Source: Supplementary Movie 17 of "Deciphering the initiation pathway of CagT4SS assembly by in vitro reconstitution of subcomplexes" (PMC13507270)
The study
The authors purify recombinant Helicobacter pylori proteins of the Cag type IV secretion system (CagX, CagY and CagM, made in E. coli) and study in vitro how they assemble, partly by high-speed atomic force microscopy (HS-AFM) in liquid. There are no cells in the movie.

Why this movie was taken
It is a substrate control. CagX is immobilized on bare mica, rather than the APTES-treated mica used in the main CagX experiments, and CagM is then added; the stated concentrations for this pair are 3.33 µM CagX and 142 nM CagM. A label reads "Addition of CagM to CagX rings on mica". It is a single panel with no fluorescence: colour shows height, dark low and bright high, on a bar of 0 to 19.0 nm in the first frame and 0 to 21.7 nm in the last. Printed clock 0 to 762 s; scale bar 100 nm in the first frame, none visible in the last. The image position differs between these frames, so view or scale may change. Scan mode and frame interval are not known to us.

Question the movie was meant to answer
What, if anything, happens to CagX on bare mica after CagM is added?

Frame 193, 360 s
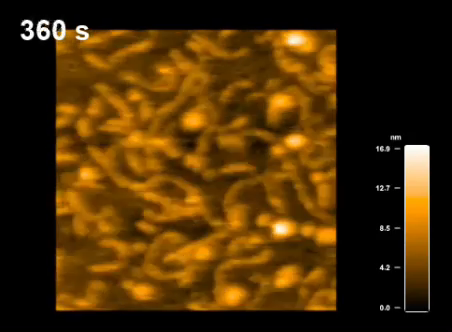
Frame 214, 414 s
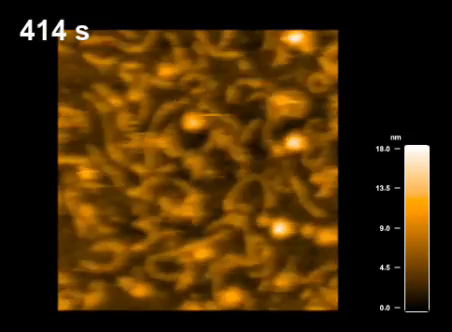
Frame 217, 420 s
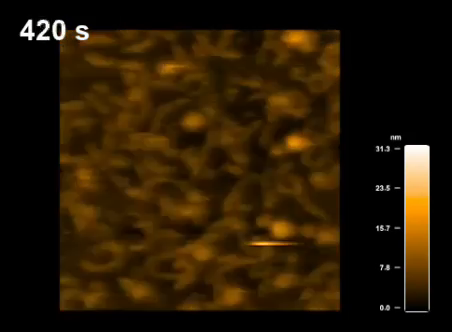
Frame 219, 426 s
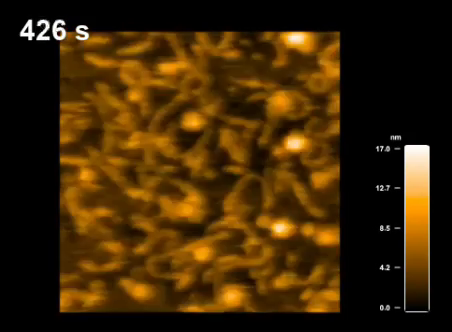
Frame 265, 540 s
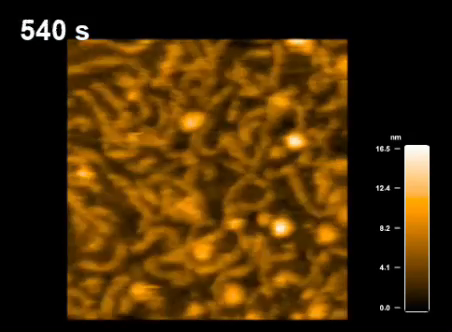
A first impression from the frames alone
A closing and reopening loop hinges on one fixed, raised junction linked to a CagX particle. Seen: the oval changes outline, opens and re-closes between about 360 and 684 s, but its base stays at one spot. From about 540 s this spot is a compact raised node, brighter than the strands. Strands meet there: the loop's left arm, a fairly straight strand running toward the lower-centre CagX particle, and another descending strand. The notes describe the loop as a free flexible polymer and do not mention a fixed node. Inference: the loop may be tethered by a branch point, a small CagX oligomer or a strand crossing, so repeated closure at one place may reflect a hinge rather than chance meeting of free ends. A simple strand overlap would also be raised.

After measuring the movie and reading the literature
Raised knot forms where a particle once sat
At one place where several protein strands meet, a bump about 9 nm high flickers and then becomes steady almost exactly where a CagX particle sat at the start, but the nearby loop was already fixed there before the bump, so the bump is not shown to be its hinge.

CagX is laid on bare mica and CagM is added; flexible strands, presumably CagM, then cover the surface. The first reader saw a loop that opens and closes above one fixed bright spot and proposed that the spot, perhaps CagX, is its hinge. I rebuilt heights from each scan's printed colour bar and registered the 128 real scans.

The hinge test came out against. The spot is 23-28 nm below the loop's base, on a stem. The base sat within about 1 px of the same line before the spot was raised and after, and the loop formed while the spot was low. The loop's weakest point was on the far side in 56 of 66 scans, and node height does not convincingly follow it. Crowding could pin the base just as well.

The spot itself is real. It exceeds 8 nm in 28 of 29 scans from 516 s, with median 9.2 nm against 3.9 nm for strands; 0 of 857 other junction detections reached 8.2 nm. It moves by about 1 nm, although 4 of 30 ordinary strand peaks are as fixed. From 366 to 516 s it flickers between about 5 and 9 nm while reference particles stay steady. Most high scans span several lines, though two are streaked.

Its history was missed. At 0 s a 7.4-nm particle, presumably CagX, stood 2.6 nm from the later bump. It smeared and sank to strand-junction height between about 140 and 180 s as strands reached it, and the site stayed low until 366 s. A random point lies that close to an original particle about 1% of the time. This favours a link with CagX, but only 1 of 6 sunken particles regained height, and the match was found after looking. Height does not decide: the earlier 5.7 nm plus one 3.9-nm strand also gives the value.

The paper uses this movie to show that no double ring forms. Supplementary Fig. 26c shows strands but its legend speaks of monomers, and the parts I read do not describe nodes or single-particle fates. The other three movies opened cannot test it. Searches found flexible filaments by HS-AFM but no matching case.

Verdict: one real raised junction on a former CagX site. CagX content is plausible but untested; a hinge role is not supported. Tagged CagX, raw trace/retrace heights and a CagM-only bare-mica control are missing and could not be run here.

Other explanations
1. Strand stacking, a CagM strand, end or small oligomer on the junction (about 35%). For: site height before (5.7 nm) plus one strand (3.9 nm) is 9.6 nm, near the observed 9.2; flicker fits a mobile end. Against: two strands alone give 7.7 nm, 0 of 857 other junction detections reached 8.2 nm, and it stayed compact for about 170 s.

2. A new aggregate landing there by chance (about 15%). For: the site was low for over 180 s. Against: about 1% positional chance; no other sustained rise from strand height in the part visible at 0 s. The tall object at 232,296 rose at about 200-260 s near the scan edge, from a place not imaged at 0 s, so arrivals cannot be excluded.

3. Tip, drift or colour-scale artefact (about 5%). For: wide streaks at 384 and 552 s; the tip may move loose material. Against: reference particles steady; most high scans span 4-7 lines.

4. Late crowding pins the loop base with no special node: explains the fixed base as well as any anchor. Untested. The remaining 5% is none of these.

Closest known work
PMC13507270 (source, opened) is nearest: same movie, and CagM filaments and rings that come apart and re-form. Left as new: one site where an original particle sinks as strands arrive and a 9-nm node later settles there.
PMC7914567 (opened, passages): HS-AFM of flexible FtsZ filaments on mica; passages read describe no node on a pre-adsorbed particle.
PMC7511236 (opened, passages): cryo-EM of the Cag core complex containing CagM and CagX; no surface dynamics.
PMC7545167 (opened; keyword search for loop/crossing/kink gave no match): septin filament assembly by HS-AFM.
PMC2768466 (abstract only, not opened): filaments equilibrated or trapped on surfaces.

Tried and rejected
A first registration failed on a library argument and was rewritten. Drift or a tip change as the cause was rejected with reference particles, and single-line spikes with the line extent of high scans. An ordinary junction was rejected on height (0 of 857), but stacking of an extra strand was not. A hinge was tested by base position, gap side and node-gap correlation and not upheld; the one nominal p = 0.013 among three tests is weak. Revival of sunken CagX sites as a rule was rejected (1 of 6). A field-wide search for sudden rises gave 17 events: 7 at the node (6 within about 4 px and a streaked one at 384 s), 4 at a flickering object near (135,136) that is not on an original tall particle, others isolated or streaks. Flicker alone is therefore not specific to CagX sites. Uniqueness of the fixed position was rejected: 4 of 30 strand-height peaks were as fixed.

